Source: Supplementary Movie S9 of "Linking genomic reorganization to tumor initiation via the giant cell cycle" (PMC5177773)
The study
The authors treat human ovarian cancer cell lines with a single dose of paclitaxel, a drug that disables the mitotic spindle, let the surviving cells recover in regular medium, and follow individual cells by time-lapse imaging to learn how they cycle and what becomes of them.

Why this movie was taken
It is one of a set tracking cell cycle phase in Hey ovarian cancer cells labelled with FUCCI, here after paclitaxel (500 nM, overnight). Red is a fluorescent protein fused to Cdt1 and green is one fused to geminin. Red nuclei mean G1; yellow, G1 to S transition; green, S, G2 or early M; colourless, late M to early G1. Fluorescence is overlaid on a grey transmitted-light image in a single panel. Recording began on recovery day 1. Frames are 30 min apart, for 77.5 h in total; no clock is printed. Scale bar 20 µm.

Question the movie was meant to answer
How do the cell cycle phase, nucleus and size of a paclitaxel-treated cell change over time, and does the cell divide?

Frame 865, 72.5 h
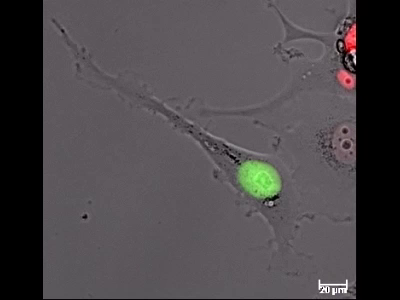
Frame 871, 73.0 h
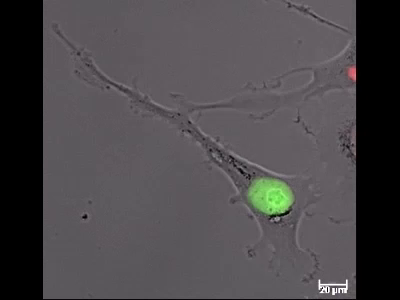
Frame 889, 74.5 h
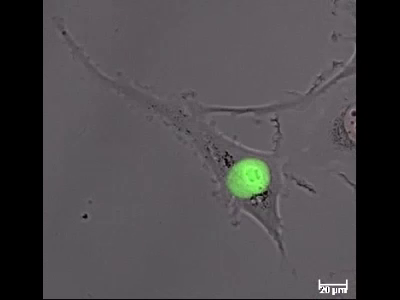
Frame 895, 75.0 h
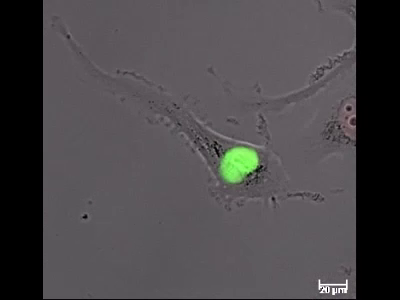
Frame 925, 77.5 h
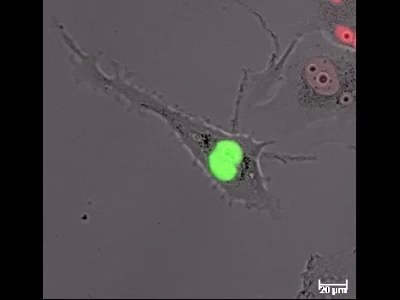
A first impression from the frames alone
The enlarged geminin-positive nucleus creases, smooths and then folds into two joined lobes with the notch against the perinuclear granules. A crease crosses the nucleus at 75.0 h and points to the granule cluster, an almost even oval returns by 76.5-77.1 h, and two lobes are joined at 77.5 h. The notch faces the granules both times, so the force is probably local, perhaps from the centrosome region, microtubule bundles or a perinuclear actomyosin ring. The cell is spread and uncleaved. It could be reversible indentation of a large soft nucleus, or the first step of the lobulation or amitotic budding proposed for giant polyploid cancer cells. The movie stops just as the lobes are clearest.

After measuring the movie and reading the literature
Enlarged cancer-cell nucleus creases, then shows one notch
In one drug-treated cell the enlarged nucleus shows an internal crease and, in the very last image, a two-micrometre notch on its granule side; one untreated cell in a sister film shows a similar notch, so ordinary nuclear folding is the likeliest reading, but its cause and whether it reverses were not seen.

Stated first: the two-lobed shape is one image of one cell, the last of the film, with no membrane, tubulin or centrosome marker. Cause, reversibility and outcome are untested.

What is seen. Each acquired image is held for six file frames, so the reader's interval is seven images. In three of seven (75.0-76.0 h) a dark line crosses the geminin-positive nucleus while its outline stays nearly plain, with concavity no deeper than background. In one of seven (77.5 h) a notch about 2.8 px, or 2 um, deep lies on the granule flank at every threshold, with only a faint dent opposite. This is a bean shape. The smooth stage between is insecure: internal detail, nucleoli included, fades at 76.5 h and green is about 40% saturated, so the crease may only have left focus.

Comparisons. The same nucleus was as concave at 18.5 h beside a vacuole (0.093 against 0.090), showed a line at 32-33 h, and went on as one elongated G1 nucleus; the vacuole makes that a different event. One untreated S8 cell, pulling in its process, made a bean-shaped nucleus with the notch towards its granules, by eye, before leaving the field. So a granule-facing notch can occur without the drug at least once. One treated S2 cell stayed below this depth in 64 of 64 interphase images. Automatic scoring of S8 failed, so no rate is given.

Reading. I favour passive folding of a soft nucleus (0.55). The crease came with a 15% fall in nuclear area as the lower process withdrew. Against that, the crease outlasted the area's recovery, the notch came with a fall of only 6%, and a 9% fall earlier gave none. A local push is possible (0.25), but granules lay on this flank without a notch for hours. Budding (0.1) and mitotic entry (0.07) are weakly supported yet not excluded, because the film stops.

In print. Figure 3C prints this image as 'Endo early M' with its area; the text covers only two replication rounds without mitosis. Budding and lobed nuclei appear in Figures 2 and 4 in other cells. Nearest opened paper, PMC13378562, shows wrinkled lamina in taxane-made HEY giant nuclei; PMC12863304 shows division-independent deformation by paclitaxel. What is left as new is one short time course in one cell.

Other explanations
(a) Local push by centrosome, microtubules, actomyosin or residual paclitaxel bundles: 0.25. For: the notch is on the granule flank in this cell and in the S8 cell; paclitaxel bundles deform interphase nuclei (PMC12863304). Against: granules touch this flank at 865-889 without a notch; granules do not mark the centrosome; in taxane-made HEY giant nuclei nocodazole, cytochalasin D, blebbistatin and Y-27632 left wrinkling unchanged (PMC13378562), though those were established giants. Untested here. 
(b) First step of lobulation or amitotic budding: 0.1. For: the paper shows budding and a lobed giant nucleus in other cells. Against: 1 image, one-sided, no separation. Not excluded, because the movie ends. 
(c) Early mitosis or endomitosis, as Figure 3C labels this image: 0.07. For: green is near its maximum. Against: cell spread, nucleolus visible, green confined to the nucleus. 
(d) Two overlapped nuclei or tilt alone: 0.03. Against: single smooth oval at 871-889; a tilted convex oval has no concavity.

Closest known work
Nearest: PMC13378562 (opened in passages): docetaxel-made giant HEY nuclei have heavily wrinkled lamina from excess lamina area, unchanged by cytoskeletal drugs. Same: cell line, drug class, enlarged single nuclei, folds. Differs: lamin imaging of established giant cells that were wrinkled even when flat; here a mostly smooth nucleus gains a fold. New here: only a 2.5 h, half-hourly sequence of crease and notch in 1 cell with known FUCCI phase. PMC12863304 (opened in passages): paclitaxel lowers interphase nuclear solidity independently of division, by SUN2, lamin A/C and microtubule bundling; fibroblasts, 1-10 nM. PMC8765745 (opened in passages): review, rigid paclitaxel microtubules proposed to break nuclei in interphase. PMC10308086, PMC13650492, PMC12910434 (abstracts only): nuclear shape and wrinkles related to excess envelope area and flattening. PMC5177773 (source, opened): budding of giant nuclei. Six searches of open papers only.

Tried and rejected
Saturation as cause of the notch: rejected, it is in red and at all thresholds. Symmetric constriction: not supported. Automatic concavity in S8 failed as a control: 123 objects, 95% at 0.255, including edge, touching and rounded cells, so I do not claim a rate there and used S8 by eye. First automatic passes on S10 and S2 were also unusable; S2 was repeated with the scale bar cut off. Integrated green was not used for amounts because of saturation. The concavity measure does find a visible case (frame 223). Area fall as a full explanation: not supported, see evidence against.

